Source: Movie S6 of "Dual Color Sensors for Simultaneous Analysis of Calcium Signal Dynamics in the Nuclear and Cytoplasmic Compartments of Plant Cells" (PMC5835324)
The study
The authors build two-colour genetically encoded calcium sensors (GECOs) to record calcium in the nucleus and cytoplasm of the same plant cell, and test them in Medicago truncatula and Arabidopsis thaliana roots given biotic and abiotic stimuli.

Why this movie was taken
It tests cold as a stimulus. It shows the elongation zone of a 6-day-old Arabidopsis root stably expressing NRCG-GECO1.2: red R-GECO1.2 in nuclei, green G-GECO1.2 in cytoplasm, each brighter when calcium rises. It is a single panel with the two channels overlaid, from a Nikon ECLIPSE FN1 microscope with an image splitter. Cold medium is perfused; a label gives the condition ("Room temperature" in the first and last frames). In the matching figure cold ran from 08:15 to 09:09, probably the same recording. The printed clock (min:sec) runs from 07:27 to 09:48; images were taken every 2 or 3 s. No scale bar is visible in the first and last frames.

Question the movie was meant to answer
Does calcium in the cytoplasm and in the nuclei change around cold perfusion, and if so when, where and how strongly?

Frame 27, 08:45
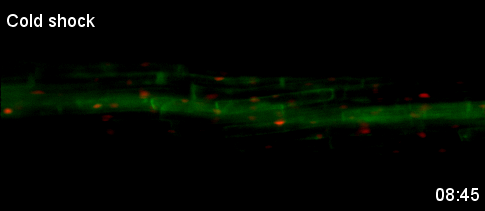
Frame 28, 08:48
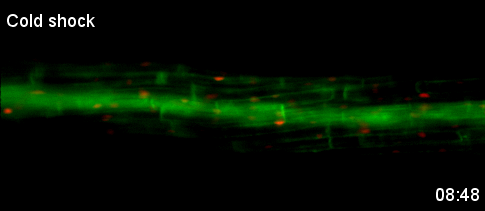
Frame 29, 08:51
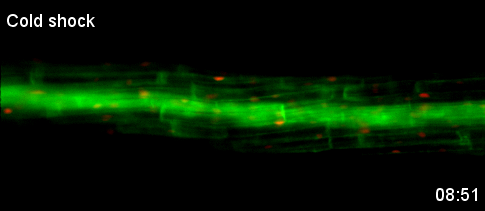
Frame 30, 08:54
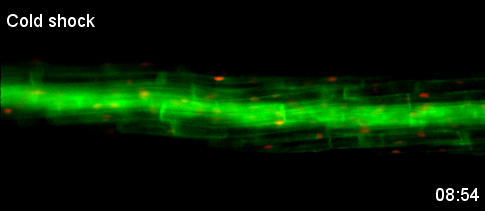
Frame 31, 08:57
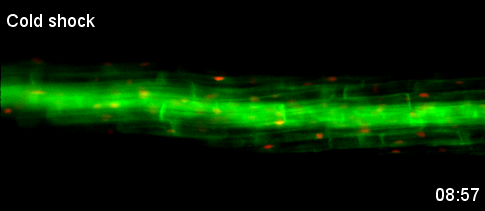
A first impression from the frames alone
Nuclear calcium peaks after cytosolic calcium and stays raised while the cytoplasm clears. Seen: G-GECO1.2 peaks near 08:57 and is falling by 09:00, yet R-GECO1.2 keeps rising in many nuclei to 09:06 or later. Some nuclei are still near maximum at 09:21 to 09:24, when only about a tenth to a sixth of the cytosolic rise remains. Nuclei keep their positions, and neighbours rise and fall independently. Inference: the nucleus may fill and empty slowly through its pores, or release and clear calcium through its own envelope. The two sensors may also differ in affinity and off-rate, and a higher-affinity or slower R-GECO1.2 would stretch the nuclear signal without any real calcium difference.

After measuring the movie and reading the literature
Cold calcium signal reaches root nuclei late
In one chilled Arabidopsis root, calcium rose and fell first in the cytoplasm and, for most measured nuclei (27 of 35), peaked some seconds later in the nucleus, an order the source paper already states and plots.

Two needed tests cannot be run: cold with the sensors swapped, and true pairing of each nucleus with its own cytoplasm. A proxy for the second came out against a general lag. With that limit, the first reader's observation stands and is already in the paper.

Seen: in this one chilled root, calcium rises and falls first in the cytoplasm. Summed green peaks at 08:57 and red at 09:03-09:06; at 09:21 green keeps 0.17 of its rise and red 0.59. Red peaks later than nearby green in 27 of 35 nuclei, equal in 4, earlier in 4, with a median of 6 s; half-fall is later in 25 of 33. Among 17 outer nuclei clear of the bright strip, 12 peak later, or 14 against cell-edge green. The nuclear transient is hardly wider than the cytosolic one, so this is mostly a shift. Only 8-10 of 35 nuclei are still above 0.8 of maximum at 09:21. Drift and bleed-through are small, but clipped dim green exaggerates how empty the cytoplasm looks.

A slow red sensor is unlikely alone. In swapped-sensor root hairs red falls only 0.8-1.5 s after green in either compartment, though with the older GECO1 pair and without cold. With the 1.2 pair, salt gives a nuclear signal that starts late but falls ahead of green, and a few cold nuclei keep pace with nearby cytosol.

Mispairing is the strong rival. Late green persists next to late nuclei, and nuclear fall time follows local green fall time (rho 0.64). Against only the slowest local cell edges, half-fall is later in just 8 of 15 nuclei and peak in 11 of 17, neither significant. That choice is biased toward no lag, but it means that the size of the lag is unsettled. One nucleus with its probable end walls does keep it: walls peak at 08:54 and 09:03, nucleus 09:12, with half-fall 21-26 s later. It is probably the cell of the authors' Fig. 7, so not an independent repeat.

The paper states cytoplasm first and nucleus 20-30 s later, plots it with the nucleus outlasting the cytosol, and proposes diffusion, envelope release or independent generation. Lags of seconds to minutes were known in tobacco cells for other stimuli (PMC5613247). What is left is the spread among nuclei, with hidden cytosolic timing the likely explanation for much of it. Mechanism is untested here.

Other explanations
1. Mispairing: widefield haze and neighbours stand in for a cell's own cytosol. FOR: lag not significant against slowest local edges (8 of 15 half-fall later), rho 0.64, late green beside late nuclei. AGAINST: outer nuclei and the end-wall pair keep a lag. Contributes: about 70%; whole effect: about 22%.
2. Slow or broad red sensor. FOR: red falls 0.8-1.5 s after green in either compartment. AGAINST: several times too small, early nuclei, NaCl decay. Caveat: those hairs carry GECO1 at unstated room conditions, not 1.2 in the cold. A relative, jRGECO1a, dissociates at 14 per s at 37 C. Sole cause: about 8%.
3. Higher red affinity. Predicts earlier rise and later fall; here rise is later too in 30 of 35. Sole cause: about 5%. R-GECO1.2 Kd not found in an opened paper.
4. Display clipping: real (70% zero green baseline), exaggerates clearing, cannot move a peak.
5. Drift and bleed-through: rejected.

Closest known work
Nearest: PMC5835324 (source, opened): same recording, same order and persistence, in Fig. 7. Left over: counts over 35 nuclei, their spread, and the caveat on pairing.
PMC5613247 (Huang 2017, opened in passages): argues Arabidopsis cytosolic and nuclear Ca responses to salt and osmotic stress are independent; cites delays of seconds to minutes between cytosolic and nuclear peaks in tobacco cells. Same kind of lag, other stimuli and sensors.
PMC4957432 (opened in passages): model in which passive pore coupling allows different nuclear and cytosolic patterns; cites delays and persistent gradients. Not cold.
PMC3797704 (opened in passages): individual Arabidopsis root nuclei followed with nuclear Cameleon; averaging gives a broader curve. No cold, no paired compartments.
PMC6422079 (opened in passages): kinetics of R-GECO relatives.

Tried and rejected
Drift, saturation and clipping, bleed-through and region size. Sensor swap from S3 and S4 (a check's single-spike measure mixed different spikes and was replaced). NaCl same-line control, one nucleus tracked simply, values after 08:48 not used because the root moves. Outer nuclei only, edge green, slowest edges and end-wall pairing: the slowest-edge version removed significance and is reported as adverse. Literature searches for an earlier cold nuclear lag found none besides the source in the open set; closed tobacco papers could not be checked.

